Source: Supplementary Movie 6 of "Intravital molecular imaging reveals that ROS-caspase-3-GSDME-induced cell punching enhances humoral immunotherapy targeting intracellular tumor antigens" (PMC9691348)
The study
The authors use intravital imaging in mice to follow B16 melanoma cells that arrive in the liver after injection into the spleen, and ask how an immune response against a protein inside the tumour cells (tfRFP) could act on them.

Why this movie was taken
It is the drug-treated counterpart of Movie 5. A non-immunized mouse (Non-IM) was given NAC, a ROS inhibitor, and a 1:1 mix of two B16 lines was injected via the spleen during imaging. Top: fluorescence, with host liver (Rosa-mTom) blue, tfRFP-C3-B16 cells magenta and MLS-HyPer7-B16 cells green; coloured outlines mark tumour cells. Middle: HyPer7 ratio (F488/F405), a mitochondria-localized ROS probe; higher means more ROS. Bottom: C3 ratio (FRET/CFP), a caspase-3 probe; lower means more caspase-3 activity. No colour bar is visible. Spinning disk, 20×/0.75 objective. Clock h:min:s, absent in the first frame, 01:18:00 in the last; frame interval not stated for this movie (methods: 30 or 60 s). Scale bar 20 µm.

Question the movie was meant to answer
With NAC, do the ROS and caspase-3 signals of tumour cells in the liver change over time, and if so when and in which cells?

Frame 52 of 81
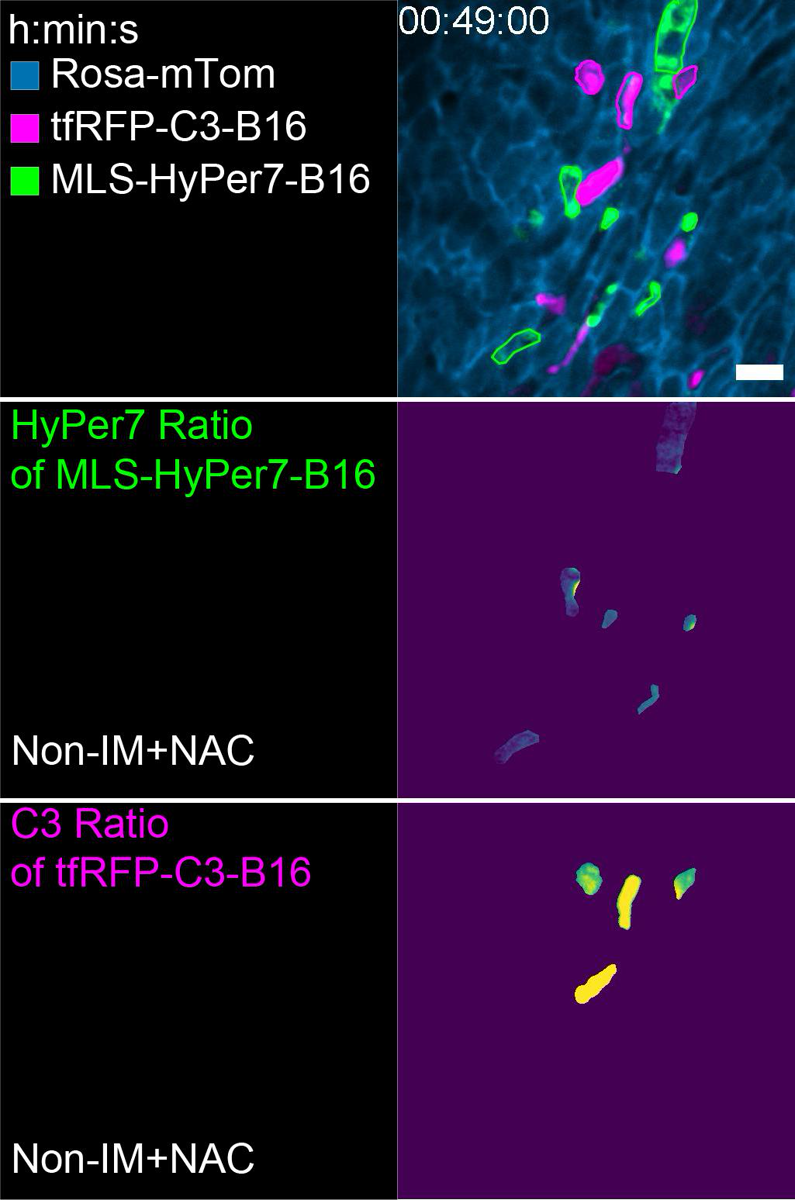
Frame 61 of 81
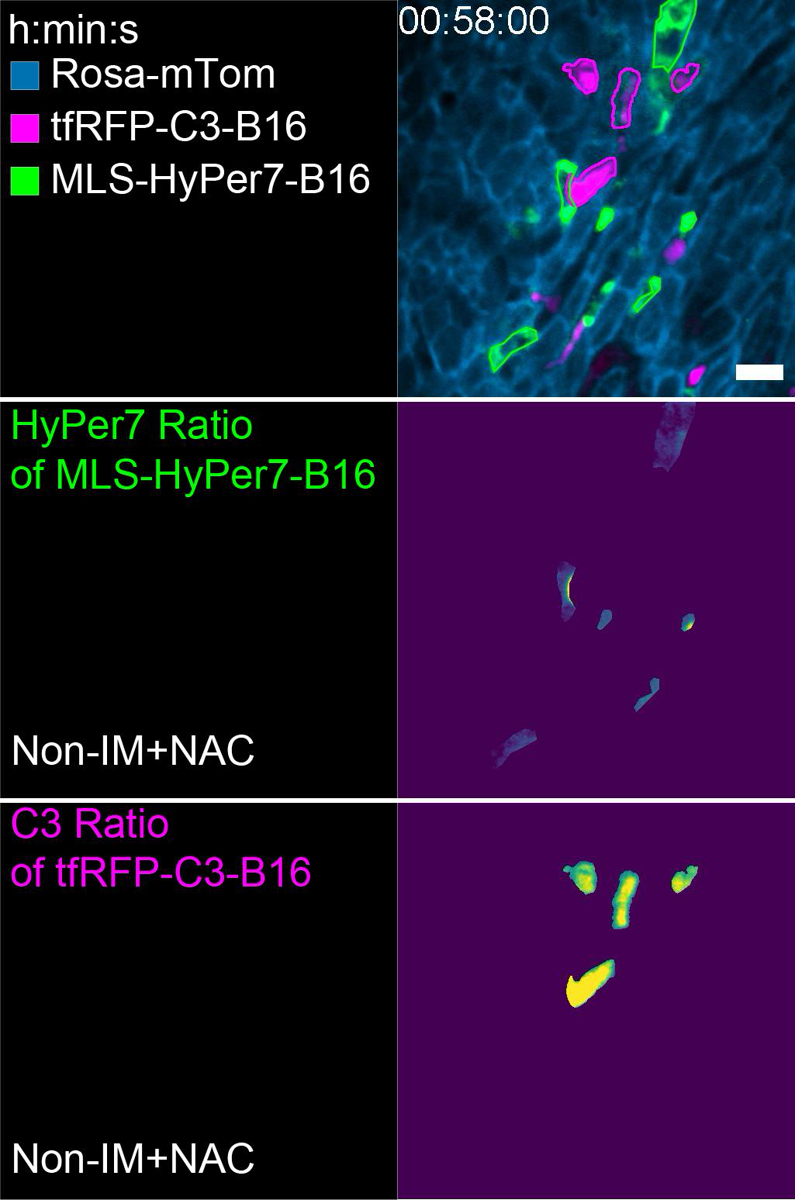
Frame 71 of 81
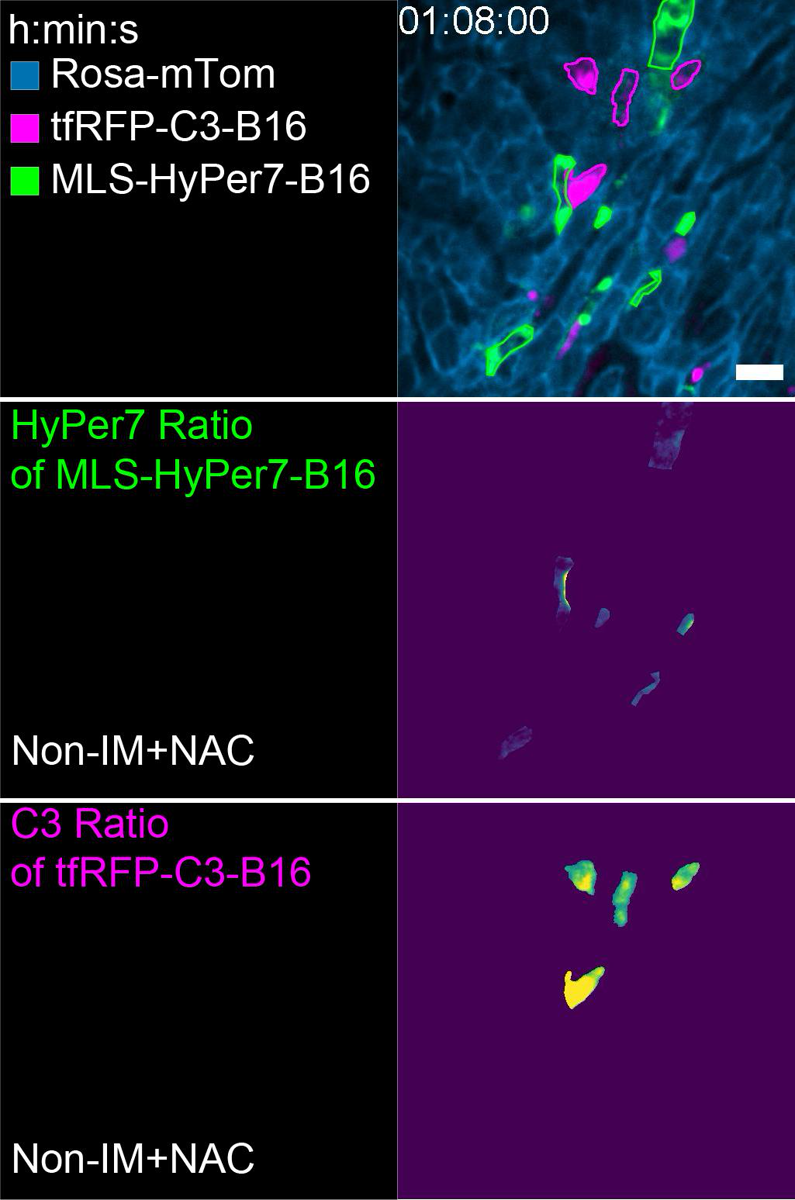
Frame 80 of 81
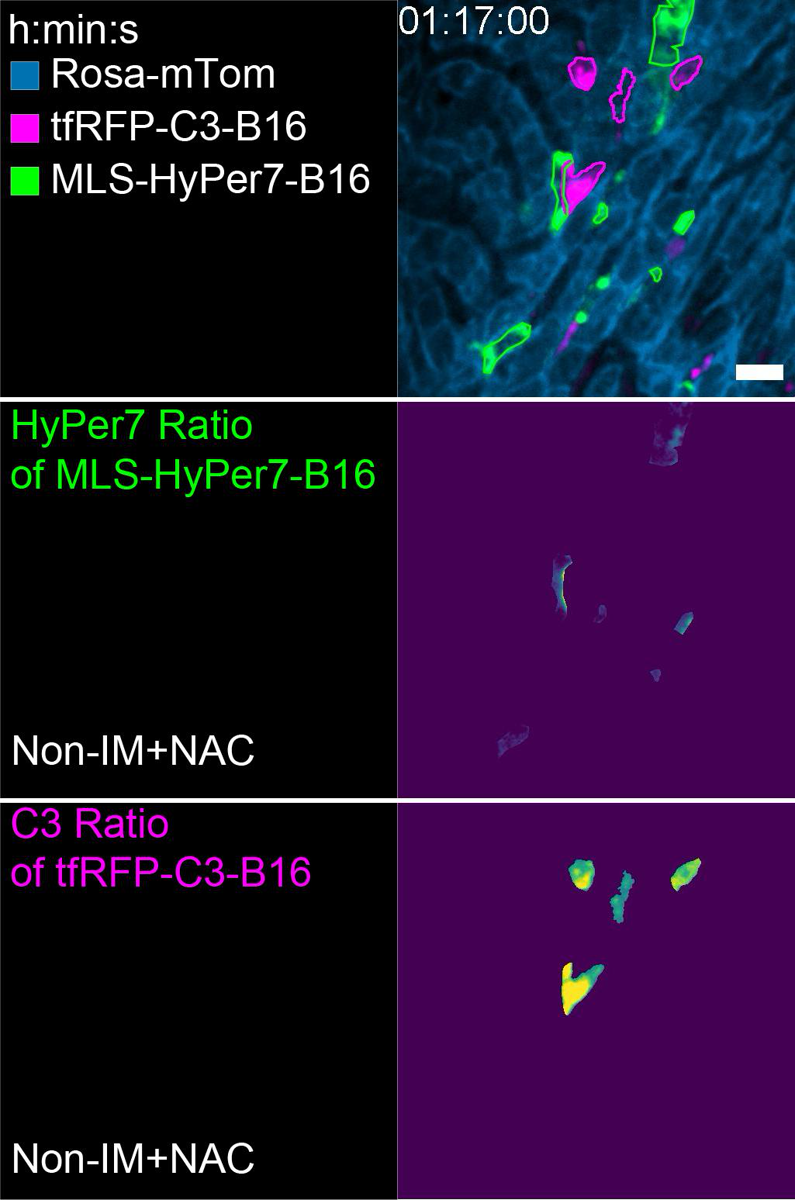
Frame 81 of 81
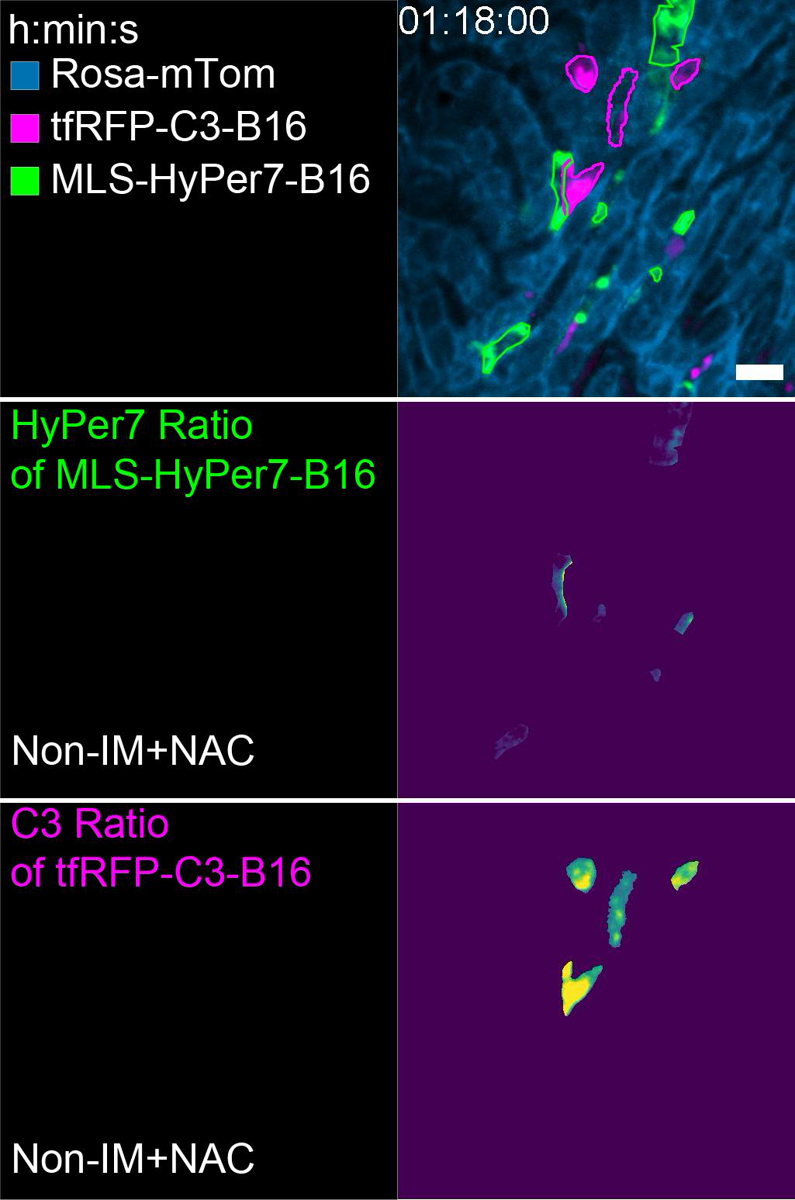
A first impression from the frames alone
TfRFP leaves the cell before most of the C3 fall, while the cell keeps its length. Seen: tfRFP in this cell fades strongly between about 46 and 58 min. The C3 ratio is still mostly at the top of the scale at 55 min, then loses its high core by about 64 min and does not recover. The outline stays long and neighbours in the same row stay bright. Established: caspase-3 can cleave GSDME to open membrane pores, in which case probe cleavage should come before or together with protein loss. Inference: the visible order is the reverse. Either a membrane leak (mechanical or pore) came first with caspase-3 following or absent, or falling signal drags the ratio down, or the C3 ceiling hides an earlier small cleavage. This is the only cell here that resembles antigen release from a lodged, non-fragmenting cell, and it happens under NAC without priming.

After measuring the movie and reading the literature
Apparent order of two signals reflects display limit
One lodged melanoma cell loses its red protein signal within minutes, but the later fall in its caspase-3 reading can be reproduced by a clipped, signal-dependent ratio, so the film does not show that leakage came before caspase-3.

The tests that would settle cause cannot be run: raw CFP and FRET, neighbouring z planes and a membrane dye are not in the film. One test came out partly against my reading and is given below.

Seen: the middle of three tumour cells loses its tfRFP. Its red signal is steady until about 50 min, halves by about 56 min and is about 14% at the end, while the left and right neighbours stay red. The mean displayed C3 ratio reaches half its fall at about 61 min. The first reader's timings are right. Only this cell, 1 of 4, shows that order.

The C3 panel is saturated. About 95% of the cell's pixels sit at the top colour before the fade, so earlier change above the ceiling is invisible. The fraction at the ceiling halves one frame after tfRFP. A model with an unchanged probe, diluted by background and clipped, fits the late frames, reproduces the half-fall at frame 64 and predicts the earlier frames. At frame 5 the cell reads 0.79 at low red, then 0.99 one minute later. The order therefore needs no late cleavage.

Against this, 14 of 18 late frames read below every early frame of matched brightness, though at the lowest signals the only early match is frame 5; a model fitted only to early frames also over-reads late ones slightly. A modest real caspase-3 response remains possible. Nor is every ratio change a brightness effect: the left cell here and one cell in Movie 5 lose ratio with little loss of red.

In Movie 5, without NAC and with little clipping, 0 of 4 cells show tfRFP first. Ratio half-falls before tfRFP in three, and falls with little red loss in the fourth. If this cell behaved likewise, the ceiling would hide it.

Why tfRFP faded is open. A lower-left green cell brightens in the same minutes, and another green signal falls, though one measure puts that fall later. Registered tissue texture changes little faster than at other times. The outline finally surrounds almost no tfRFP, so kept length is weak evidence of an intact cell.

The paper already shows tfRFP vanishing without particles in non-immunized mice and suggests shear stress. For NAC it plots only the mean C3 ratio. Low-signal ratio artefacts are known.

Judgement: real dimming in one cell, uninformative order. Background-subtracted CFP, FRET and tfRFP across the recorded 3 um z-steps would decide it.

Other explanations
For the order:
1. Early cleavage hidden above the ceiling, then membrane opening, as the paper proposes (about 20%). FOR: Movie 5 has ratio first in 3 of 4 cells and ratio without much red loss in the fourth; matched late frames mostly read lower; the ceiling would hide it. AGAINST: nothing in this cell shows it.
2. Leak first, caspase-3 afterwards or absent (about 10%). FOR: mean ratio lags 5 min; 14 of 18 matched frames fit a real late fall; abrupt tfRFP loss exists in Movie 4. AGAINST: null reproduces the lag; 0 of 4 cells in Movie 5; 1 of 4 here.
For the fade:
3. Focus or tissue shift (about 45%). FOR: lower-left green cell brightens with half-rise at frame 58 against tfRFP half-fall at 59; green pixels beside the row drop from 365 to 123 between frames 53 and 69. AGAINST: a second measure put that green neighbour's half-fall later, at frame 66; after non-rigid registration local tissue correlation over 14 frames is 0.93-0.96 in the fade window and 0.94-0.97 elsewhere; left and right cells keep tfRFP.
4. Real protein loss (about 50%). FOR: neighbours stay, Movie 4 precedent. AGAINST: no z-stack or dye; slower than Movie 4, where the cell goes in about 3 min.
5. Bleaching: unlikely; the right cell gains red and the left loses 15%.

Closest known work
Nearest: PMC9691348 (opened), the source. Same cells and field; reports tfRFP disappearance in Movie 4 and mean C3 decline here. Not reported: order of tfRFP and C3 in a cell. What is left as new is only the caution that this movie cannot give that order.
PMC8418531 (opened): low signal and background errors make false FRET-ratio gradients; same class of artefact, in cultured cells and not from a clipped display.
PMC7681101 (opened, passages): same laboratory's calcium and caspase-3 imaging under CTL attack; calcium influx dozens of minutes before caspase-3. Immune-driven.
PMC8849286 (opened, passages): B16 cells with a caspase-3 FRET probe and a calcium probe in lung, NK-driven.
PMC8720079 (opened, passages): GSDME-dependent influx and GSDME-independent efflux in cultured secondary necrosis; caspase first.
PMC12697764 (opened, one passage): necrosis after caspase activation without GSDME; caspase first.

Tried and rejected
- Pixel matching of ratio to red gave 0.99 early against about 0.7 late at equal red in the middle cell, which speaks for a real fall. I give it less weight because dim early pixels lie at the left edge, where tfRFP and C3 masks appear offset and blur mixes bright pixels; this was not independently tested.
- Earlier reading that ratio and red fall together throughout Movie 5: withdrawn after separate tracking.
- A constant probe sitting exactly at the ceiling (r0 = 1.0) fits worse, rms 0.039; the null needs a true ratio about 13% above it.
- Rigid tissue correlation fell from 0.98 to 0.52; mostly deformation, since non-rigid registration restores 0.91-0.99.
- Green inside the cell as a Venus proxy: too close to tissue level.
- Integrated tfRFP halves at frame 61, so the fade is not just a changing outline.

